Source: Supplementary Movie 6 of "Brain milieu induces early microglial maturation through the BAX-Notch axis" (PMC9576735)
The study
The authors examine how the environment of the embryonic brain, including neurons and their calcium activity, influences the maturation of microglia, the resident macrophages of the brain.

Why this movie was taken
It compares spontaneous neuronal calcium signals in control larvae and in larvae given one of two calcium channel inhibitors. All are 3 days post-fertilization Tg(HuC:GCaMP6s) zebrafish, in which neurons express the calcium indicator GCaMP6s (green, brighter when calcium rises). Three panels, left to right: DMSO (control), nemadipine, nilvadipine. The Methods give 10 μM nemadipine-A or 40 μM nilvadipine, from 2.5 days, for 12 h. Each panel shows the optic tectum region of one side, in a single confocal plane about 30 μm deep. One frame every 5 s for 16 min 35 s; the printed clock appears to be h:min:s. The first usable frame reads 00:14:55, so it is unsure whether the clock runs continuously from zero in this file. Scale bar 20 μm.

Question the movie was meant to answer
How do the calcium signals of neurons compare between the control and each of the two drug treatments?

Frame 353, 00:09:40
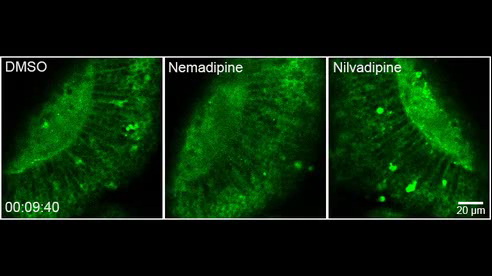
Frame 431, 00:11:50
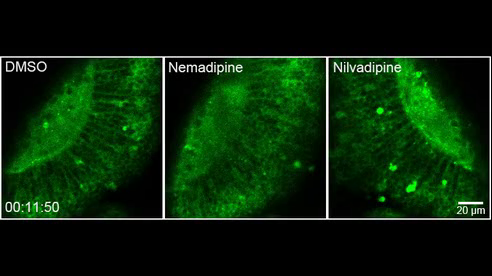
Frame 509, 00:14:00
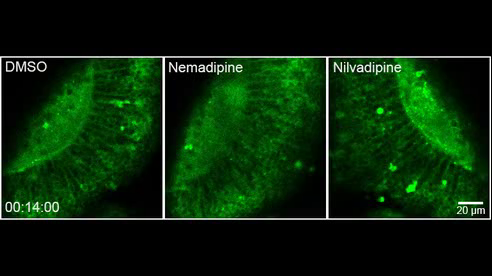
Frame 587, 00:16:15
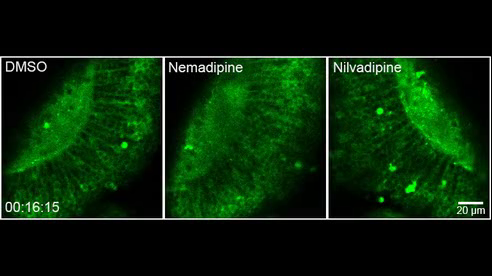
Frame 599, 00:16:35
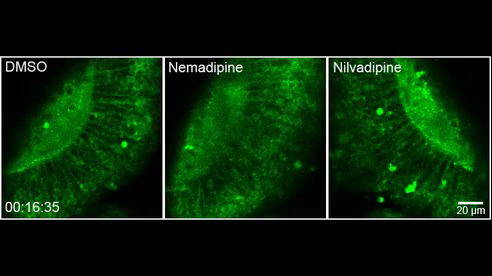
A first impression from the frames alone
A second cell brightens faintly as its neighbour fragments, then compacts when the remains move toward it. Seen: a faint irregular spot is evident in the close-ups from about 8:25, while the first cell is breaking up, and I do not see it clearly in the preceding samples. It stays faint for about 6 min, becomes a crescent by 14:30 and a smooth filled ball by 15:00, and remains so to the end. The last remnant of the first cell moves toward it in the same half minute. Inference: the two events may be linked, either because a phagocyte moved to a newly stressed cell, because it contacted a viable cell and triggered its compaction, or because the first death released signals that loaded a neighbour with calcium. Chance is plausible with one pair.

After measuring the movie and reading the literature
Dying neuron brightens as neighbour's remains start moving
In one control fish brain, a faintly glowing neuron brightened and rounded into a ball, starting within seconds of a dead neighbour's last fragment beginning to slide toward it; this happened for 1 of 8 newly formed balls, and the cause is untested.

During brain development many newborn neurons die and are eaten by microglia. In this control panel, a remnant of one bright cell and a second bright cell lie about 16 um apart beside a dark, unlabelled pocket.

What could not be tested comes first. The movie has no microglial or death label and one plane, so neither a phagocyte nor a cause can be shown. A survey for repeats went against a general rule: of 8 round bright bodies that appeared during three movies, only this one had a neighbour that moved.

What is seen is solid for this one event. The second cell is at background until about 430 s, climbs to a faint plateau about eight times its earlier signal, steps up again at 860 s in about 20 s, and is a smooth ball by 895 s. Its signal doubles before it rounds, so this is brightening and then compaction. Its first rise starts about 40 s before the first cell visibly breaks up (432 against 475 s), which argues against break-up as the trigger, although the first cell was bright from the start.

At 862 s the first cell's last remnant starts a 6 um slide, within one time point of the second cell's step. The two approach from 16 to 8 um, and the remnant fades beside the ball. The rest of the panel does not jump. Random onsets would agree this closely about 2% of the time, but the match was chosen after seeing it. Nearness itself is ordinary: some pair lies this close in 65% of random placements.

The reading I prefer, at about even odds, is one phagocyte in the dark pocket handling an old meal and a second, already failing neuron. Zebrafish microglia are known to eat neurons one after another and to move phagosomes inward, and the source paper's Annexin V-positive neurons hold high GCaMP and become balls. The pocket is the darkest spot found in that layer, but it was dark from the start and could be a gap.

The nemadipine panel speaks both ways. Two bright bodies 19 px apart later converge and disappear together, but the older one did not move when the newer one lit up.

The source paper shows single dying neurons, not pairs or their timing. This is at most one new example of sequential clearance seen through neuronal calcium. Labelled microglia with neuronal GCaMP in stacks would decide it.

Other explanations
(a) Independent developmental deaths, timing by chance (about 33%). For: random placement puts some pair of 5 bodies within 22 px in 65% of trials and one of 4 new bodies near the first in 36% (approximate mask); most new balls form without a moving neighbour. Against: two random onsets in 450-985 s agree within 5 s in 1.9% and within 10 s in 3.7%, but this ignores selection after the fact, so it is an optimistic figure.

(b) A bright cell carried into the plane, or local tissue movement (about 12%). For: single plane; leftward creep precedes the step. Against: crescent-to-ball change in place; panel texture stable.

(c) Death of the first cell loads or kills the neighbour (about 3%). Against: the neighbour rises about 40 s before the visible break-up, and bodies are about 16 um apart at the second step. For: the first cell was bright from time 0, so an earlier signal is not excluded; corpse contact kills neurons in injured culture (PMC3312890).

(d) Phagocyte contact kills a viable neuron (about 2%). Against: about 7 min of prior sustained abnormal signal. Not testable without a microglial label.

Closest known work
Nearest: PMC9674339 (Moller et al. 2022; opened, passages read). Same: zebrafish microglia take up apoptotic neurons one at a time, move branch-tip phagosomes to the cell body, and the delay between uptakes grows with the distance between neurons. Differs: no neuronal calcium in the passages read. Left as new: one neuron's calcium step coinciding with transport of a neighbour's remnant, n = 1.

PMC9576735 (source; opened): sustained GCaMP and rounding of single AV+ neurons; no pairs.

PMC4553390 (opened): microglia engulf UV-killed spinal neurons; no unspecific death seen near the laser target; weak evidence against bystander killing.

PMC3312890 (opened): corpses kill neurons on cell-body contact in injured mouse culture; other system, hours rather than minutes.

PMC11232372 (not opened; abstract opening): GCaMP-filled neurons and cytotoxicity in neonatal slices.

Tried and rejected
Drift, panel-wide focus jump: nothing unusual at either step. Codec refresh step: changes spread over several time points. Spatial clustering as evidence: ordinary under random placement. Break-up as trigger: order reversed by about 40 s. Compaction at constant signal: signal doubles before rounding. General rule that balls form beside moving remnants: 1 of 8 new balls. Nemadipine pair as a repeat of the timing: rejected, its neighbour moved 0.4 px. Calcium cannot be separated from protein concentration with a single-colour sensor; causation cannot be tested here.

